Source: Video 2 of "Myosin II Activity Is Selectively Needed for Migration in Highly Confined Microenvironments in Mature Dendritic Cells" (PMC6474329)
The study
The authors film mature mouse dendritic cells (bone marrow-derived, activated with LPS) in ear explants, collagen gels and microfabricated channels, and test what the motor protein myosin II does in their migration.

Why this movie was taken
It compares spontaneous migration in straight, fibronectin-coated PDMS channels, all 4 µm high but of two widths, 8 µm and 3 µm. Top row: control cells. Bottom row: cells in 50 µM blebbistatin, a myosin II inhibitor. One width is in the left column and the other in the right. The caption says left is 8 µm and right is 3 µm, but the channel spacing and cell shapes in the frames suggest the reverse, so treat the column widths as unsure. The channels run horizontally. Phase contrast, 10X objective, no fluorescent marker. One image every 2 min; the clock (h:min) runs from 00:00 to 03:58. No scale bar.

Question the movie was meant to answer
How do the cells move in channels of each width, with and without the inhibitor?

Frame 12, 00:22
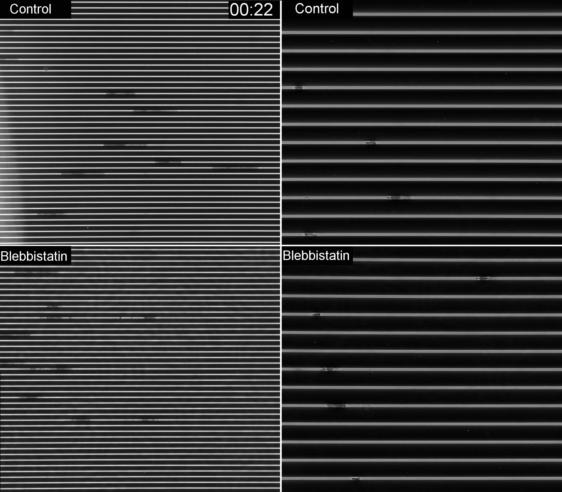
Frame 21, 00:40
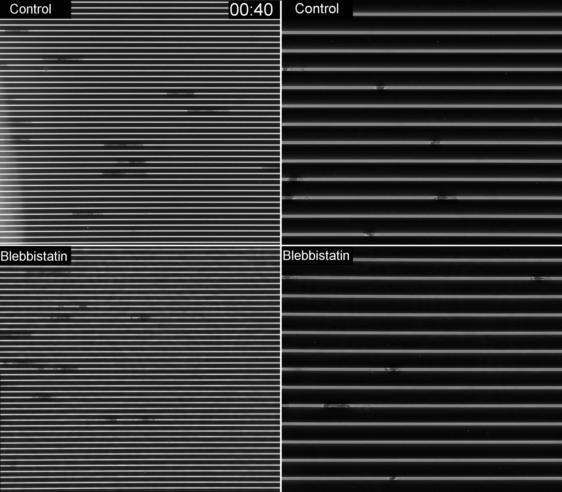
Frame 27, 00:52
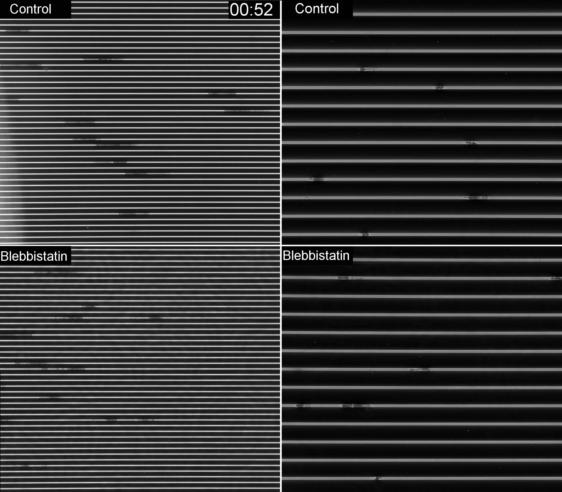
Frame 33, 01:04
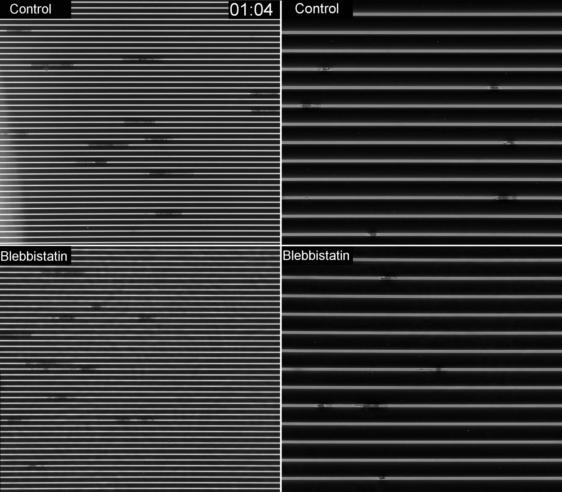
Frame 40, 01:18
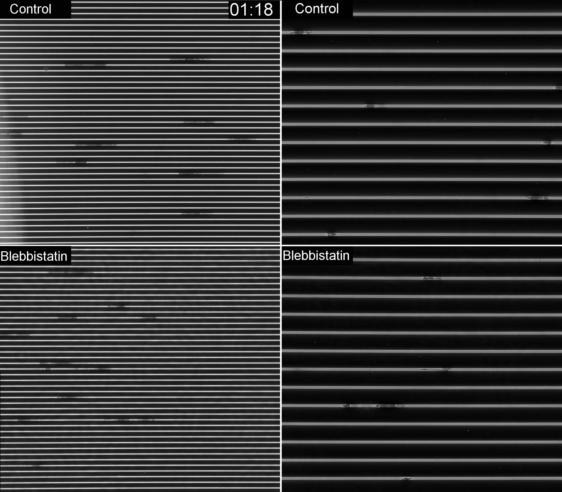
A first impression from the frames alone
The cost of myosin II inhibition depends on channel width: large in close-set channels, almost absent in wide ones. Frames: close-set controls glide the length of the field and many leave at the far end, while most inhibited close-set cells creep in the entry-side half. Wide-channel inhibited cells run about as fast as controls. Established: confinement can support low-contractility, actin-driven migration, and myosin II is often expected to matter more as squeezing increases. In immature dendritic cells, blebbistatin also slows migration in 7 µm channels. Inference: in mature cells there may be a confinement threshold above which contractility limits speed. The direction of the effect depends on which column is 3 µm, and the caption contradicts the visible spacing.

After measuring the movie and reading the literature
Blocking myosin slows cells only in tight channels
In this movie dendritic cells with their myosin II motor blocked move about a third as fast as untreated cells in the close-set (very probably 3 µm) channels, while no slowing was detected in the wider ones, which is the main claim of the source paper and is plotted in its Figure 2C.

What could not be tested comes first: there is one field per condition, no scale bar, and no second channel movie, so this movie alone cannot separate channel width from a difference between devices. 

Mature dendritic cells crawl along bare channels without an attractant. Does the contractile motor myosin II matter more when the channel squeezes them? The first reader saw inhibited cells creep in close-set channels yet run about normally in wide ones.

That is there. Position-time pictures of every channel were tracked. In close-set channels 18 of 24 inhibited tracks averaged under 1 px/min, against 2 of 33 controls; in wide channels the counts were 1 of 13 and 1 of 14. Median speeds were 2.40 and 0.74 close-set, 2.39 and 2.07 wide, and the interval on the interaction excludes equal slowing (ratio of ratios 0.32, 0.17-0.57). Counting one value per lane gives the same answer. Synthetic cells planted in empty lanes are measured correctly in every panel up to 5 px/min, though not at 8, and slopes taken without a tracker agree.

Some measurements pull the other way. Pooled slopes in wide channels are 25-29% lower with the drug, so 'no slowing detected' is right and 'no slowing' is not. A few very fast objects were lost, in both wide panels. 

Which column is narrow? Bright lines on the left are half as wide and control cells there twice as long, as in the authors' 3 µm drawing. Inhibited cells, however, are equally long in both columns. I infer that the caption, which says left is 8 µm, has the sides swapped.

Seen: width-dependent slowing in these fields. Untested here: its cause. Resistance of the walls, the nucleus, or a change of propulsion mode would all fit. The authors favour resistance and also discuss distinct motility modes.

None of this is new. It is the title of the source paper, its text gives no significant loss at 8 µm and 30% and 50% at 5 and 3 µm, Figure 2C plots it, and a second inhibitor repeats it. Immature dendritic cells were already known to slow with blebbistatin in channels. Figure 1 and Supplementary Figure 1 concern gels and ear tissue, and the gel movie cannot test width. What remains is clerical: the swapped sides in the caption and a drug label on Supplementary Figure 2A that disagrees with its legend. The finding is real, correctly read, and already published as the main claim, so I score it low.

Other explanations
(1) Columns are as captioned (left = 8 µm), which would reverse the reading: against - line width, control cell length and agreement with Fig. 2C; about 3%. The line-width test assumes equal magnification in both columns; there is no scale bar. (2) Device, field or dose difference: one field per condition here cannot exclude it. For the paper's claim, three experiments and a second inhibitor argue against; about 5%. (3) Tracking bias from the lower-contrast close-set blebbistatin panel: against - planted cells are measured correctly there, the threshold sweep changes nothing and slopes without a tracker agree; about 2%. (4) A real but modest loss in wide channels: open here (pooled slopes 25-29% lower, interval 0.63-1.84); it would soften 'almost absent' to 'smaller', not remove the interaction. (5) Switch of motility mode in wide channels: discussed by the authors, compatible with the main reading, not tested.

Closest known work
Nearest: PMC6474329 (source, opened): same cells, drug, movie and result; nothing is left as new in the main finding. PMC4491822 (passages opened): blebbistatin or myosin IIA loss slows immature dendritic cells in microchannels; differs in maturation, and no width-by-drug comparison in the passages read. PMC3777879 (not opened, abstract opening only): T cells need myosin IIA to squeeze the nucleus through endothelium. PMC9110550 (not opened, abstract opening only): tumour cells need contractility in random collagen but largely not in stiff microtracks.

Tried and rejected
Reversed columns (line width; control cell length, though inhibited cells do not differ in length between columns). Tracker bias (planted cells, threshold sweep, slope measure). Late decline (close-set gap present in all thirds). Debris in the bottom wide lane (removing it keeps the result). A sharp confinement threshold: two widths cannot show one, and the paper's 5 µm data look graded. Missing fast objects: the tracker loses cells near 8 px/min; these were few and in both wide panels. Tests that cannot be run here: replicate fields, mask or scale bar, para-nitroblebbistatin and knockout cells in channels.

